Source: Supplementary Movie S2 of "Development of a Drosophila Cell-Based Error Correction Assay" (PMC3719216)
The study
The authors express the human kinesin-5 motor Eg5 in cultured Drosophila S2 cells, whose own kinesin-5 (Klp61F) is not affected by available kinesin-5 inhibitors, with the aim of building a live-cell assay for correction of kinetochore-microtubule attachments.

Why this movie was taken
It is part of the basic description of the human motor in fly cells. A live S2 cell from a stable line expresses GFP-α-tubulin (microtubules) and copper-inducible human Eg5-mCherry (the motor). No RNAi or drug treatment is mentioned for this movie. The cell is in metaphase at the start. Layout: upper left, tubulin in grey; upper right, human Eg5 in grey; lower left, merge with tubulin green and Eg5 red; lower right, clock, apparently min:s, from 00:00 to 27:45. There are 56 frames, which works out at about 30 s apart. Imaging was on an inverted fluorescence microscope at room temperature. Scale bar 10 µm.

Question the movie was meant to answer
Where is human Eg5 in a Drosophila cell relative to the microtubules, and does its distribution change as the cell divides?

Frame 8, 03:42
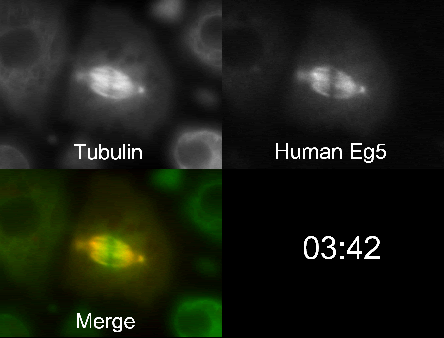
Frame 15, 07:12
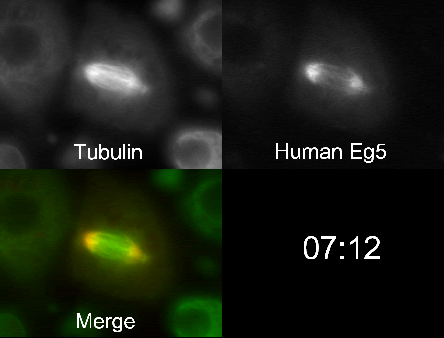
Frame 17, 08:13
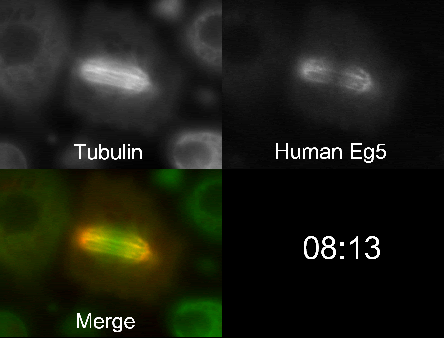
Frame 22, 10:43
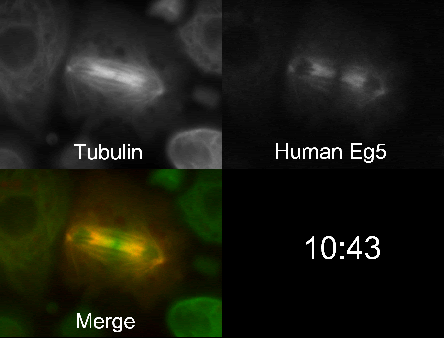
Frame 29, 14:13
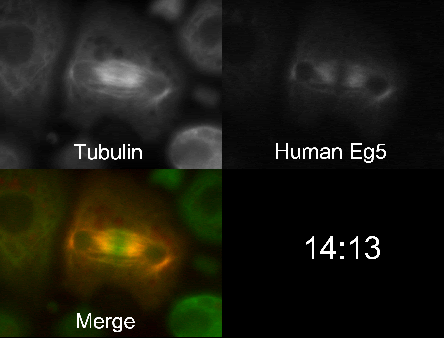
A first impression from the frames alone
Human Eg5 switches from polar caps to midzone-flanking bands within about a minute, after first concentrating at the poles. Seen: Eg5 moves poleward into compact caps at anaphase onset (frames 11 to 13), is still capped at 07:42, forms inward streaks at 08:13 and two bands at 08:43. Tubulin is continuous along the bundles throughout, so tracks were available before the switch. The switch is abrupt, nearly simultaneous at both poles, and coincides with the start of tip-to-tip elongation. Inference: a cell-wide trigger, such as falling Cdk1 activity or dephosphorylation of the motor or a partner, may change Eg5 from poleward-held to plus-end-biased. The advance of the inner edges (about 2 µm per side by the earlier notes) allows either walking or release and rebinding.

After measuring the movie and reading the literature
Motor leaves spindle poles midway through cell division
In one well-resolved dividing fly cell, a human motor protein goes from caps at the two ends of the spindle to two bands either side of a motor-poor middle over about two minutes, but the images do not show that it walked there or reversed its preferred direction.

What could not be tested comes first. These movies have no chromosome marker, photoactivation, Cdk1 reporter or imaging faster than 30 s, so the route and cause of the change stay open. The measurements come from one cell.

Eg5 is a four-headed motor that crosslinks and slides microtubules. The first reader saw it jump from polar caps to bands flanking the midzone within a minute and suggested a switch to plus-end bias.

The change of pattern is real in 2 of 2 half-spindles of this cell. Caps in frames 13-16 become streaks at frame 17 and bands at frame 18, while tubulin stays continuous. The onset is not a refocus: the neighbouring cell's sharpness is nearly constant through frames 16-19 and jumps at frame 20. Movie 1 shows the full sequence by eye; Movie 6 shows bands without compact caps. That is one of three movies opened.

Measurement changes the description. The pole-to-band Eg5 ratio, per tubulin, climbs from 1.2 at frame 10 to 1.9/1.8 (left/right) at frame 16, then falls to 1.55/1.40 at frame 18 and 1.09/1.15 at frame 21. The shift takes about 2-2.5 minutes, its later part crossed by the refocus. The earlier climb is mainly loss from the band zone: polar Eg5 per tubulin hardly rises. Lengthening had already begun (11.4 µm at frame 11, 13.6 at frame 16).

Whether Eg5 moves from cap to band is unresolved. Integrated flanking signal is flat over frames 16-19. Against that, band Eg5 per tubulin gains about 13% and the brightest bundle pixels 17-25% over frames 17-19. Poles lose 20-24% per tubulin, and the centre also falls. A motor newly drawn to plus ends should fill the centre unless another crosslinker excludes it; competition with Ase1p is reported in fly embryos.

I favour loss of a polar pool, held on shortening kinetochore fibres or by pole-directed transport, with partial rebinding. This is inference, and cytoplasmic Eg5 does not rise as it would simply predict. Cdk1 phosphorylation controls Eg5 targeting, but in S2 cells cyclin B1 falls in cytoplasm at anaphase onset and persists at centrosomes, so timing does not single it out.

The paper says Eg5 remained on midzone microtubules through anaphase; Figure 1B has one blurred anaphase still, and Figure 5 and the primer supplement add nothing. Midzone Eg5 is known in human anaphase; a mammalian study of Eg5 'dynamic reorganization' could not be opened. What remains new is timing in one cell: a new case of a known kind.

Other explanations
Not mutually exclusive.

1. Cell-wide biochemical trigger (falling Cdk1 or dephosphorylation), about 40% as a contributor. FOR: both halves change within about one frame; Cdk1 tail phosphorylation governs human Eg5 pole targeting and dynactin interaction (review PMC8232732); cyclin B1 falls through S2 anaphase. AGAINST: cytoplasmic cyclin B1 drops already at anaphase onset while the centrosomal pool lasts until about 1 min before DNA decondensation. Untested here.

2. Eg5 becomes plus-end-biased and walks from cap to band, about 15%. FOR: inward streaks at frame 17; the band gains above. AGAINST: no moving front resolved; flat integrated band signal; the equator, where plus ends interdigitate, becomes poorest in Eg5 (centre E/T 0.33 to 0.23-0.27, frames 16-19); band Eg5/tubulin stays below metaphase. Exclusion by another crosslinker could mask plus-end bias.

3. Tubulin redistribution or geometry as sole cause, about 20%. FOR: poles separate and tubulin spreads outward at the same time. AGAINST: polar Eg5 falls per unit tubulin.

4. Focus or display artefact, under 5% for the onset (a check sharpness; Movie 1 by eye); it does affect numbers from frame 20.

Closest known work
NEAREST OPENED: PMC3719216 (source): same movie and endpoints. Left as new: only the timing and the measured pole/band/centre changes in one cell.

PMC8232732 (kinesin-5 review; passages opened): same kind: pole enrichment by dynein-dynactin and TPX2, Cdk1 tail phosphorylation controlling targeting. It cites Gable et al. 2012, 'Dynamic reorganization of Eg5 in the mammalian spindle throughout mitosis requires dynein and TPX2', by title the closest result; I could not open it (a check used a guessed id), so it may already show this sequence.

PMC8098747 (passages opened): EG5 on midzone microtubules in human anaphase, independent of PRC1; no cap-to-band time course in passages read.

PMC5192431 (passages opened): in fly embryos kinesin-5 lies along the interpolar bundle and binds competitively with Ase1p at the midzone, a possible reason for the dark equator; native motor.

PMC6706241 (passages opened): cyclin B1 decline in S2 anaphase; no Eg5 in passages read.

PMC4877575 (passages opened): Cdk1-site phosphorylation detaches yeast Cin8 from anaphase spindles; yeast motor.

PMC3080273 (passages opened): S2 anaphase B; no kinesin-5 localisation in passages read.

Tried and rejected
Fractional coordinates fail from frame 27 because the tip rule loses the asters; replaced by physical zones with several settings. Refocus as cause: steps at frames 20 and 38, after the onset. The Movie 1 profile was captured by label and neighbouring cell from frame 34 and is not used. Blur control gave correlations only (frame 16 against 18 rises 0.89 to 0.94); band formation under blur was not tested. 'Transient polar over-concentration' was dropped: bleach-scaled polar Eg5/tubulin rises at most about 14% on the left and 2% on the right. Wholesale transfer of a conserved cap pool is not supported by integrated signal, though a partial gain is. Guessed ids for Gable 2012 and an S2 kinesin paper could not be opened; searches did not return them.

